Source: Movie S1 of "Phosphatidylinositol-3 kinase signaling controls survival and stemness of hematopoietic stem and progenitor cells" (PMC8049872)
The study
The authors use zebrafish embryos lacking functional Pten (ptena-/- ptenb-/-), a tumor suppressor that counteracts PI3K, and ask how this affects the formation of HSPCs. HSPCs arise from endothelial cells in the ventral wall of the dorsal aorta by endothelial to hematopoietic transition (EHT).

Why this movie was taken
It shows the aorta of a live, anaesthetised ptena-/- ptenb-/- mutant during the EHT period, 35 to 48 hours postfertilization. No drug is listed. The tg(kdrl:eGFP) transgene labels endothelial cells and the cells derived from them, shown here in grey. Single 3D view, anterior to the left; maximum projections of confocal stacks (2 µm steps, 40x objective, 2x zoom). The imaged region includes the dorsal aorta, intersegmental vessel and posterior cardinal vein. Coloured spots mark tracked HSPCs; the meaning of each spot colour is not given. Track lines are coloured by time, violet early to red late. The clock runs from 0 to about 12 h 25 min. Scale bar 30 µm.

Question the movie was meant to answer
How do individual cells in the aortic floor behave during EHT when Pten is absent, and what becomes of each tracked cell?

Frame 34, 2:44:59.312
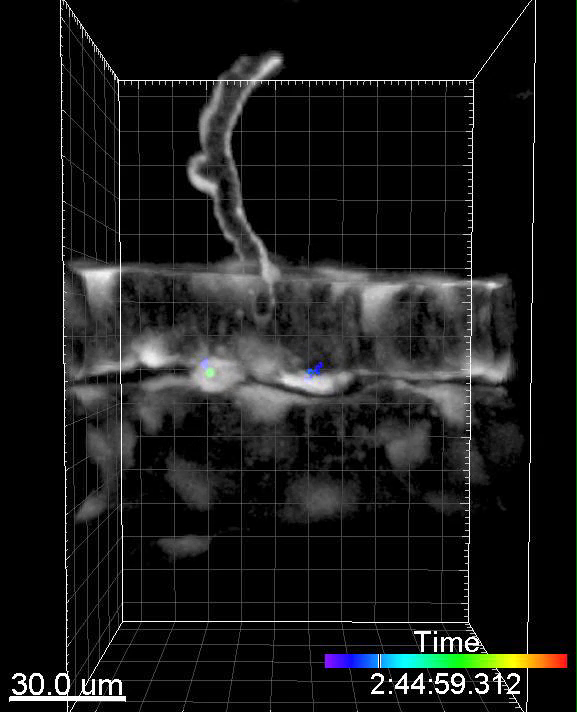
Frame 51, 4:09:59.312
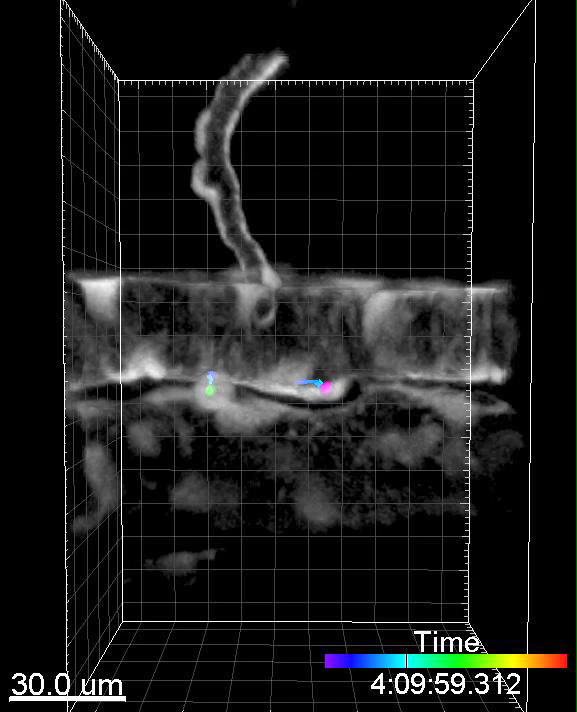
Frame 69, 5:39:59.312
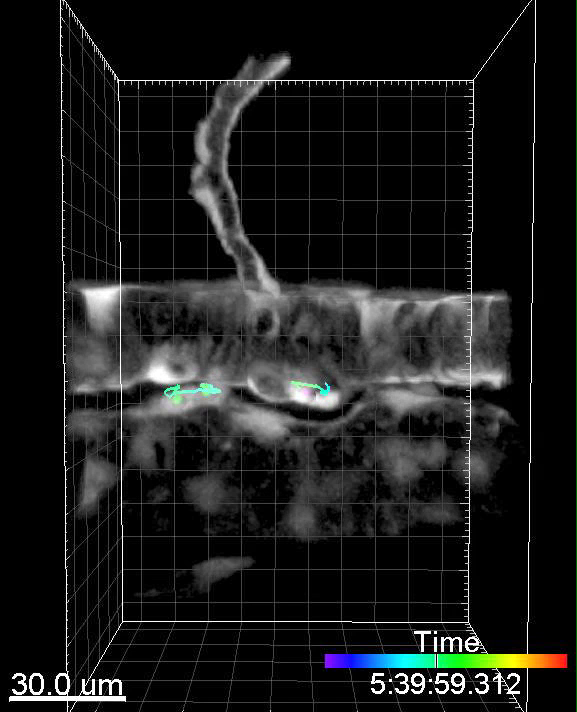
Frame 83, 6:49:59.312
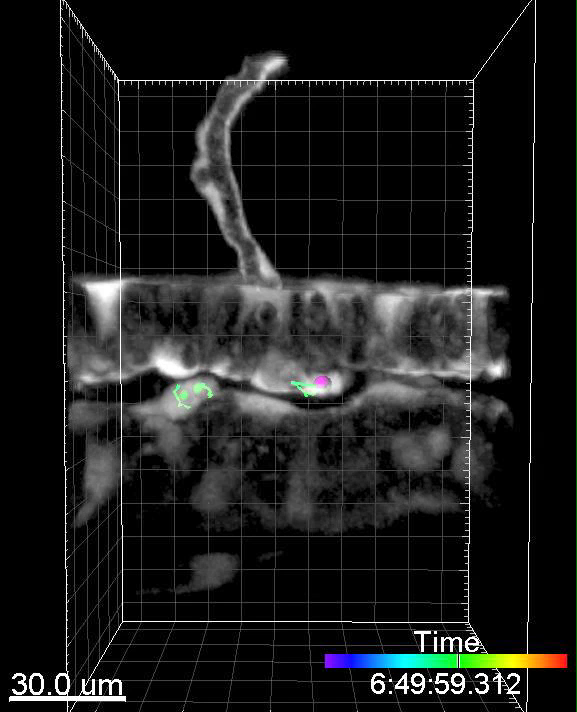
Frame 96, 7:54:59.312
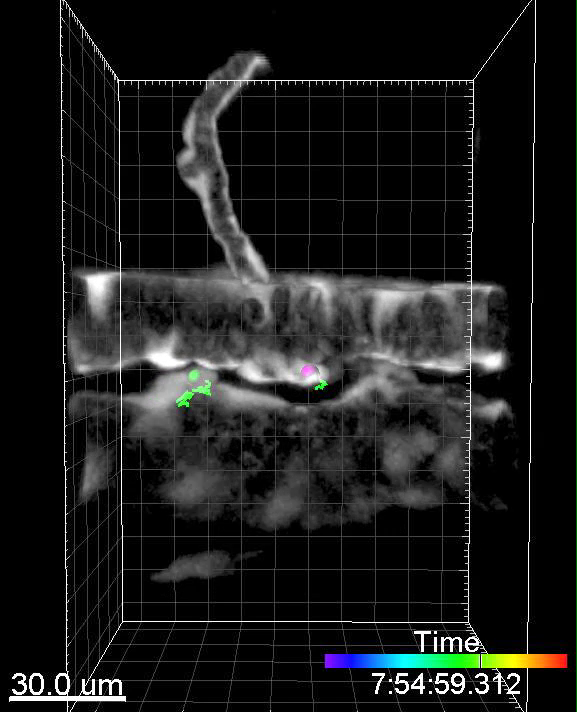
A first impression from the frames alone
A haemogenic cell stalls in EHT for about 12 h, repeatedly reversing its shape, then fragments within about 10-15 minutes. The frames show this cell cupping, flattening, cupping again, bulging into the lumen and forming knobs that merge back, always attached to the floor. It is one mass at 11:50, shows separate rounded bodies by 12:00-12:05 and is scattered by 12:10-12:25. Blebbing and variable duration occur in normal EHT, but a stall this long followed by sudden collapse does not look like slow decline. High PI3K-Akt normally favours survival, so death here is unexpected. My inference is that junctions fail to release and prolonged tension triggers death; a slow death causing the stall is the alternative.

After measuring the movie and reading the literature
Mutant blood stem-cell precursor lingers, then breaks apart
In one zebrafish embryo without Pten, one cell that should leave the aorta to become a blood stem cell stayed in the vessel floor for about 12 hours and then broke into pieces, a failure to detach and break-up that the source paper already reports as its main result.

Untested first: no movie carries a death, junction or myosin reporter, and no untreated wild-type movie is supplied. So neither the cause of this cell's death nor whether its stall is longer than normal can be settled. The count is one cell in one embryo.

What is seen: in zebrafish, blood stem-cell precursors bend out of the aortic floor and leave. This magenta-tracked cell, already bent in the first frame, stays for about 12 hours while green-tracked cells in the same view leave. It is a lobed mass at 11:50, sends out a knob at 11:55, is several round bodies at 12:00 and scattered by 12:10-12:25. Bright-spot counts corrected for brightness step from about 13 to 20 per frame, with no such step in two control stretches of floor. Frames after 150 are a frozen end frame.

Two details need narrowing. The reversals are about three cycles between cupped and nearly flat, almost never inverted; a second metric did not confirm their timing, and overlap with a bright shoulder leaves doubt that this is always one cell. And the end is mixed: the break-up is abrupt, but lobes appear from about 9:20-10:00 and spot counts rise from about 8-9 to 13 beforehand. Against a steady decline, the outline was just as irregular in the first five hours, and the stricter count falls back in the last hour.

The other movies fit a PI3K link. No tracked cell fragments in the PI3K-inhibited mutant; one of two tracked cells does in the inhibitor-treated wild type. The stall cannot be compared there.

The source paper already reports the core: 13 of 24 mutant cells failed to detach and disintegrated, with none in wild type, caspase-3 and acridine orange evidence of apoptosis, rescue by PI3K inhibition, and the remark that Pten loss is usually linked to survival. Fig. 1f-g shows intact to fragmented within 20 minutes, though the supplied movie does not match those stills. Normal emergence is itself variable, with stabilisation phases of random length and blebs hours before exit. Bursting or partial extrusion is known when flow or actomyosin is disturbed.

What is left is one cell's time course without a matched control. Verdict: a real event that is the paper's headline result; the junction-tension mechanism is inference only.

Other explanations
These are not all mutually exclusive.
1. Junctions fail to release and prolonged tension triggers death (the first reader's mechanism; about 12%). For: stall precedes visible lobes by many hours, abrupt final step; phospho-mutant myosin or no flow also gives bursting. Against: no junction or tension measurement; lobes appear 2-3 h before the end.
2. The cell was already failing, and stalled because of it (about 40% for the last 2-3 h; unknown earlier). For: lobes and raised normalised spot counts from 9-10 h. Against: solidity was just as low at 0-5 h, and the higher-threshold count falls in the last hour.
3. Long duration and cycling are ordinary EHT, only the end is abnormal (about 60% for that part). For: in wild type, flat-to-cup averages 6.5 h (n = 7, very variable), stabilisation phases have stochastic length, closing speed oscillates (~40 min), blebs form hours before exit; in Fig. 1c-e a wild-type cell marked at 00:25 is still marked at 04:05. Against: the published oscillation is of closing speed, not whole-cell cupping over hours.
4. Phototoxicity after about 12 h of imaging (about 7%). For: the Movie S3 event is labelled 12:05 in Fig. 3, and a sih-morphant burst came at 11:10 in a 13.3 h movie. Against: 0 abortive events in imaged wild type; disintegration at 06:45 in Fig. 1g.
5. Two overlapping cells taken for one (about 20%). For: two lobes at frames 66-78, track jumps. Against: no separation before break-up.
6. Rendering artefact (under 2%): pieces move between frames, control boxes show no step.

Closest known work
Nearest: PMC8049872 (the source, opened): same genotype, same failure to detach and disintegration, apoptosis, rescue. Left over after it: only one cell's time course (at least 12 h dwell, about three flattening cycles, lobes for 2-3 h).
PMC6105311 (opened, passages): normal EHT is variable and discontinuous; two of the released cells in a sih morphant burst, one at 11:10 of a long movie; phospho-mutant Myl9b cells fragment; cites runx1 knock-down for fragmentation during EHT. Differs in perturbation; most of its bursting cells had emerged.
PMC8085226 (opened, passages): states from cited work that with disturbed actomyosin many cells are extruded only partially and burst. Close to the first reader's mechanism; not Pten.
PMC11136496 (opened, passages): two emergence types by apicobasal polarity and possible abortive emergences in ArhGEF11 morphants; not Pten, and no stall-then-fragment course in the passages read.
Kissa and Herbomel 2010: not opened; known here only through PMC6105311 and the source.

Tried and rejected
Fixed-threshold area was confounded by rising display brightness and was dropped; frame-adaptive masks and brightness-normalised spot counts replaced it. Lower-edge sagitta was noisy and gave different peak times, so it does not confirm the cycles. Solidity as evidence for late decline was rejected: it is as low at 0-5 h. My first reading, that the end was clearly progressive, is narrowed: lobes come earlier, but the break-up itself is an abrupt step. Among the control boxes, the anterior count differs slightly between early and late at the lower threshold (p = 0.014) and the posterior at the higher (p = 0.02), far smaller than the cell's change. Frozen or spliced frames rejected for the event. Eight literature searches surfaced no per-cell stall-then-fragment time course in Pten mutants; only openly licensed titles and abstracts are searched.

